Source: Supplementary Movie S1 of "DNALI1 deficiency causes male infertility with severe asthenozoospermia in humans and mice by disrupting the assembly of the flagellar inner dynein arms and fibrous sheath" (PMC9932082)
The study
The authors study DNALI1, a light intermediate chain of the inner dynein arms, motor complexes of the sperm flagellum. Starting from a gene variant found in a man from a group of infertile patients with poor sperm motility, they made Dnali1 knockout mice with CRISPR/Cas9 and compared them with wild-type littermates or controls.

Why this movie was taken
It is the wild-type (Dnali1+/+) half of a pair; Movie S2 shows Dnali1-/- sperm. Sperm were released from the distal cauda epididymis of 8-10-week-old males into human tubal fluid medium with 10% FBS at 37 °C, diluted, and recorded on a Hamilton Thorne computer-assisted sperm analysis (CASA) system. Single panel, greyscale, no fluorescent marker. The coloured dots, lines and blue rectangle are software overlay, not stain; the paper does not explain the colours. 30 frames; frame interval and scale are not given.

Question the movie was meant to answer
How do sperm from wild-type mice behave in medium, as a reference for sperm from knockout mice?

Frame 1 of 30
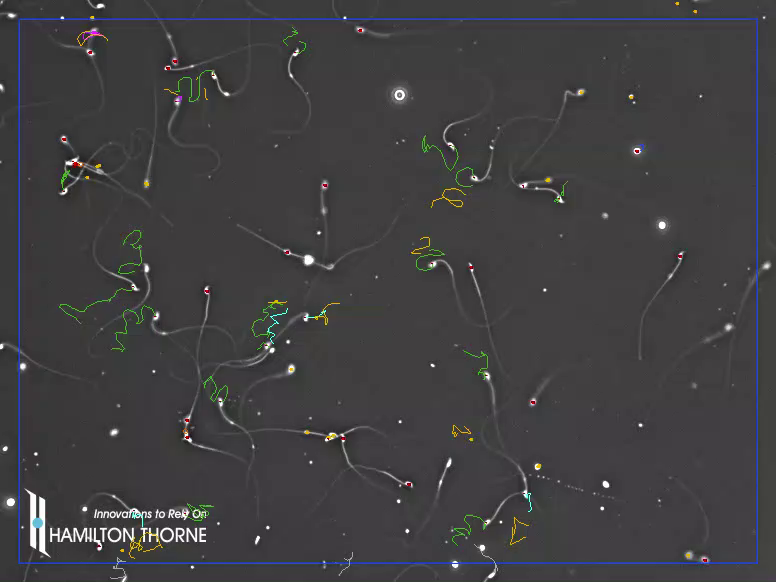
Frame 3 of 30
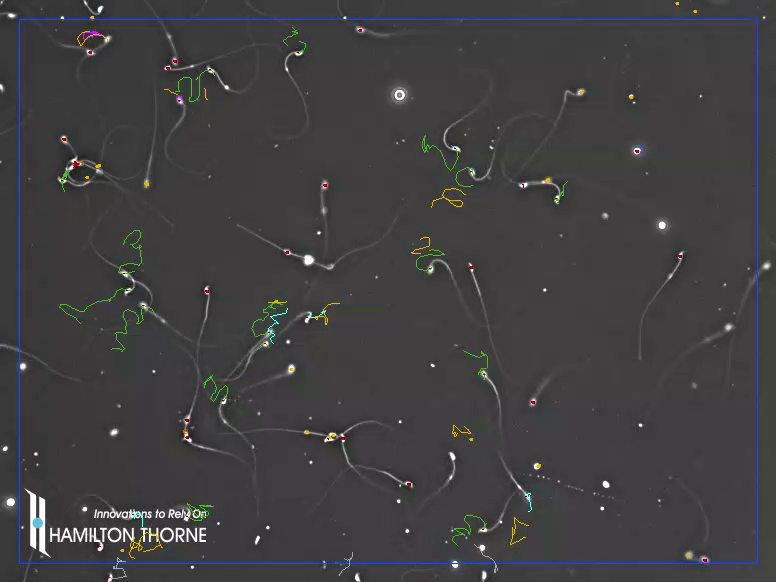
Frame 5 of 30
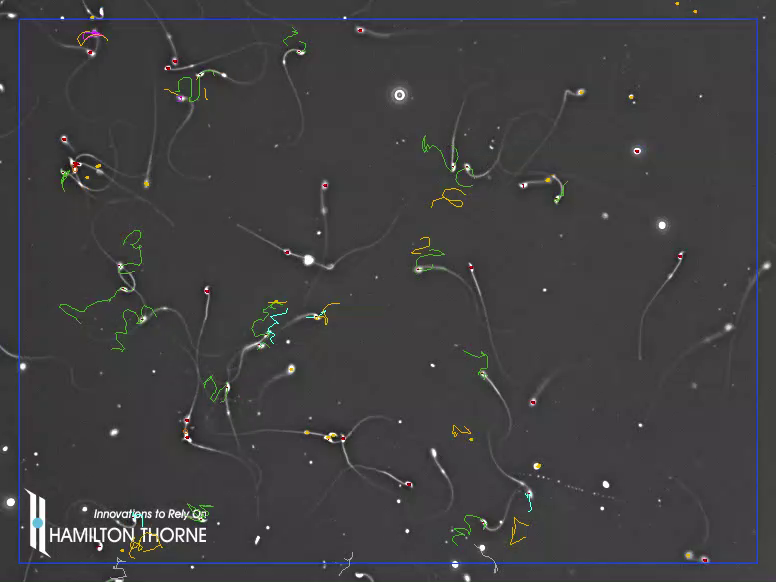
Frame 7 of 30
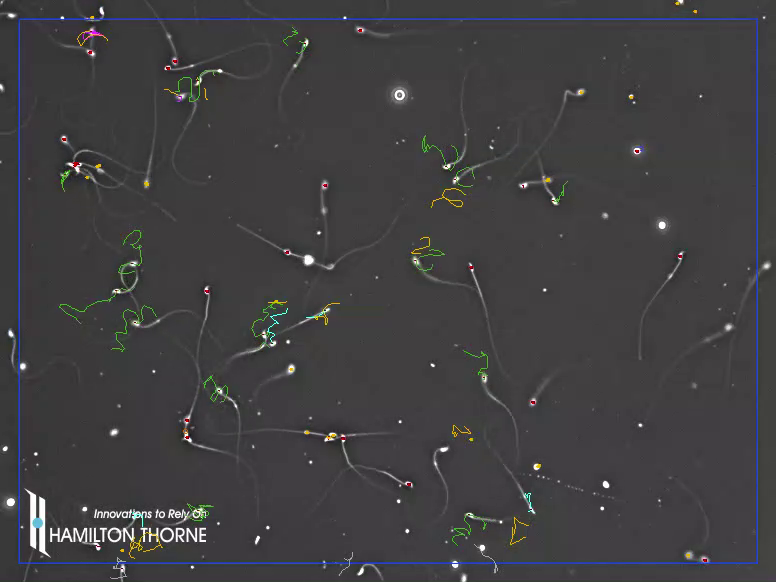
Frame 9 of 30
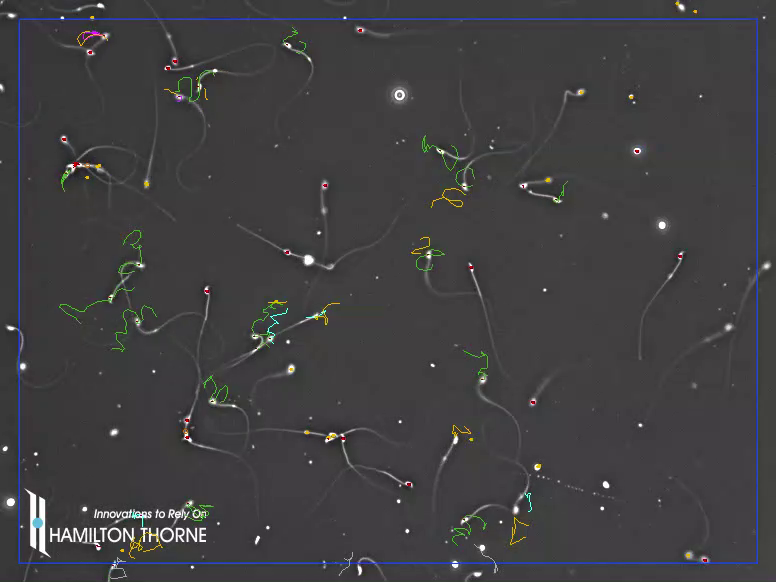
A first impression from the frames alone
Beat period differs more than twofold between motile sperm in the same field, and each cell holds its own rhythm. The notes and summary stress a beat of about 8-9 frames, but frame-by-frame reading shows several rhythms. The trio's middle sperm advances in bursts about 8 frames apart (14-18, then 22-26). The trio's lowest sperm repeats its head swing about every 10 frames (leftmost or upper turning points near 3, 12-13 and 22). The head-pinned sperm repeats the same S-shaped tail at about 1-2, 14-15 and 28-29, so about 13-14 frames. Its neighbour's head rises and falls only once in about 20 frames (high near 3 and 22-23, low near 13-14), drawing a square-wave track. These ratios need no frame interval. The same dyneins, medium and temperature can therefore give very different frequencies, perhaps through different cAMP/ATP state, early hyperactivation (slower, deeper bends) or surface drag. A knockout comparison based on one mean frequency would hide this. The summary's statement that tethering need not slow the beat also holds only for some tethered cells.

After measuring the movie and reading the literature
Neighbouring mouse sperm beat at different rates
In one half-filled view of normal mouse sperm, twelve measured cells beat at rates differing about 1.5-fold (twofold if one cell filmed for a single beat is included), three of them irregularly, and such differences between cells have been measured before.

Two parts of the claim are not secured. Stable rhythms need several separate cycles, and only 4 of 12 measured sperm have two or more that do not overlap; all four are fast cells. 'More than twofold' depends on one sperm filmed for one full cycle.

What is seen is that these sperm do not share one beat. I tracked heads and followed the bend of the front flagellum. Five of 12 sperm cycle in about 8.4-10.7 frames, three in about 12-14, one in 19.2, and three are irregular. A shared period of 9.3 frames explains 2%, 4%, 17% and 26% of the motion of the four slower steady cells; their own periods explain 88-97%. Other positions along the flagellum give similar periods for these, less exactly for the slowest (19-23 frames). Smooth wave progress argues against aliasing. The spread is 1.5-1.7 fold without the slowest cell and 2.1-2.3 with it.

Three of 12 speak against a fixed rhythm. One goes from 9.5 to 16.3 frames in a long bend; one beats, lies nearly straight for frames 16-24, then bends deeply; one is irregular. In seven selected clean cells 97% of interval variance is between cells, but with the irregular three this falls to 50% (p = 0.17), and over all 12 it is 65% (p = 0.055). Overlapping intervals make even these p values optimistic.

Cause is untested. Slower cells do not bend significantly more (rho 0.45, p = 0.26, n = 8), which neither supports nor excludes hyperactivation. Contact remains possible: the stalling sperm's head stays almost fixed beside a still tail, and the slowest sperm's head lies near a pinned neighbour's for most of the movie. Head brightness did not settle whether cells roll. There is no chemical readout.

The knockout movie is almost still (0.06% against 4.3% strongly varying pixels), so it offers no beat to compare, and there is no second wild-type movie. The source paper plots only percent motile and calls knockout sperm immotile; Figs 1 and 4 have no beat data. No mean beat frequency is used that could hide variation.

The nearest paper, PMC8159377, found that cycle times differ strongly between five tethered wild-type sperm over hundreds of cycles. Wild-type basal rates of 8.0 +/- 3.7 Hz and a bicarbonate shift from 2.7 to 9.1 Hz are also in print. This movie adds a short, uncalibrated example. The useful correction is that some cells stall or change rhythm.

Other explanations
1. Aliasing: against, waves progress smoothly and half-cycles usually span 4 or more frames. 0.03.
2. Rolling or out-of-plane motion lengthening apparent periods: for, in free mouse sperm phase fitting gave 3.1 Hz where the beat was 6.2 Hz because of a reorientation. Against, R430 and P repeat matching shapes at 13-14 frames. Head-brightness test was inconclusive: best-fit period matches the beat in R430, R560, N and C220 but with R2 only 0.37-0.55, and not in TR or trio lowest. Not excluded, especially in N, B450, R485. 0.15 as main cause.
3. Attachment or contact drag: for, P is pinned; C220's head moves 0-1 px per frame at frames 20-26, in its prolonged bend, beside a stationary tail; B450's head moves 0-2 px per frame through most of frames 16-21; N's head is 9-17 px from P's head at most of frames 13-30 and 21-29 px already at frames 5-12, so my earlier-half comparison (10.4 against 8.8 frames) is not clean evidence against contact. Against, R560's head stays nearly in place but it cycles in about 10 frames; a published tethered cell kept its rate on release. 0.25.
4. Early hyperactivation: needs slower cells to bend more. Spearman of period against bend range 0.45, p = 0.26 (n = 8); 0.50, p = 0.25 (n = 7, without N). Right direction, not significant, underpowered: neither shown nor excluded. 0.15.
5. One rhythm plus scatter: against, common-period fit in R430, P, N and trio top. 0.03.
Rivals 3 and 4 may be parts of the best explanation; likelihoods overlap.

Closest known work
Nearest: PMC8159377 (opened passages). Tethered mouse sperm, about 400 fps; ANOVA of cycle time among 5 wild-type cells F = 50.31 (4, 306 df), p < 1e-16. Same: periods differ between wild-type cells over repeated cycles. Differs: tethered and calibrated with 40-60 or more cycles per cell; here free and pinned cells share one field for 1-3 cycles. Left as new: only another, weaker example.
PMC4354980 (opened passages): free and tethered mouse sperm; medium-dependent rates, individual cells, rolling and attachment as sources of diversity; one tethered cell 3.9 Hz, little changed on release; hyperactivated example 3.7 Hz.
PMC4298566 (opened passages): wild-type basal 8.0 +/- 3.7 Hz (s.d.), individual values plotted.
PMC2991337 (opened passages): 2.67 to 9.13 Hz with bicarbonate in cauda sperm; a shift with state, not coexistence in one field.

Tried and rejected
Global recurrence showed no common period. Automatic traces rejected where they jumped to a neighbour: P at frames 13-22 (replaced by row-wise tail position), trio middle before 14, trio top before 7, trio lowest at 1-3 and 12-13. R450 merged with R475 after frame 6 and was dropped; B525 and 'pink' were dropped; R475 gave no full cycle, so it is not among the 12. Trio middle: 8.4 by crossings, near 9 by peaks at 20 and 29. Head brightness as a rolling test was inconclusive; period-bend correlation was not significant. Different measures disagree in C220 (8.3-14.6) and R485 (8.3-13.2), so those cells have no defined period.

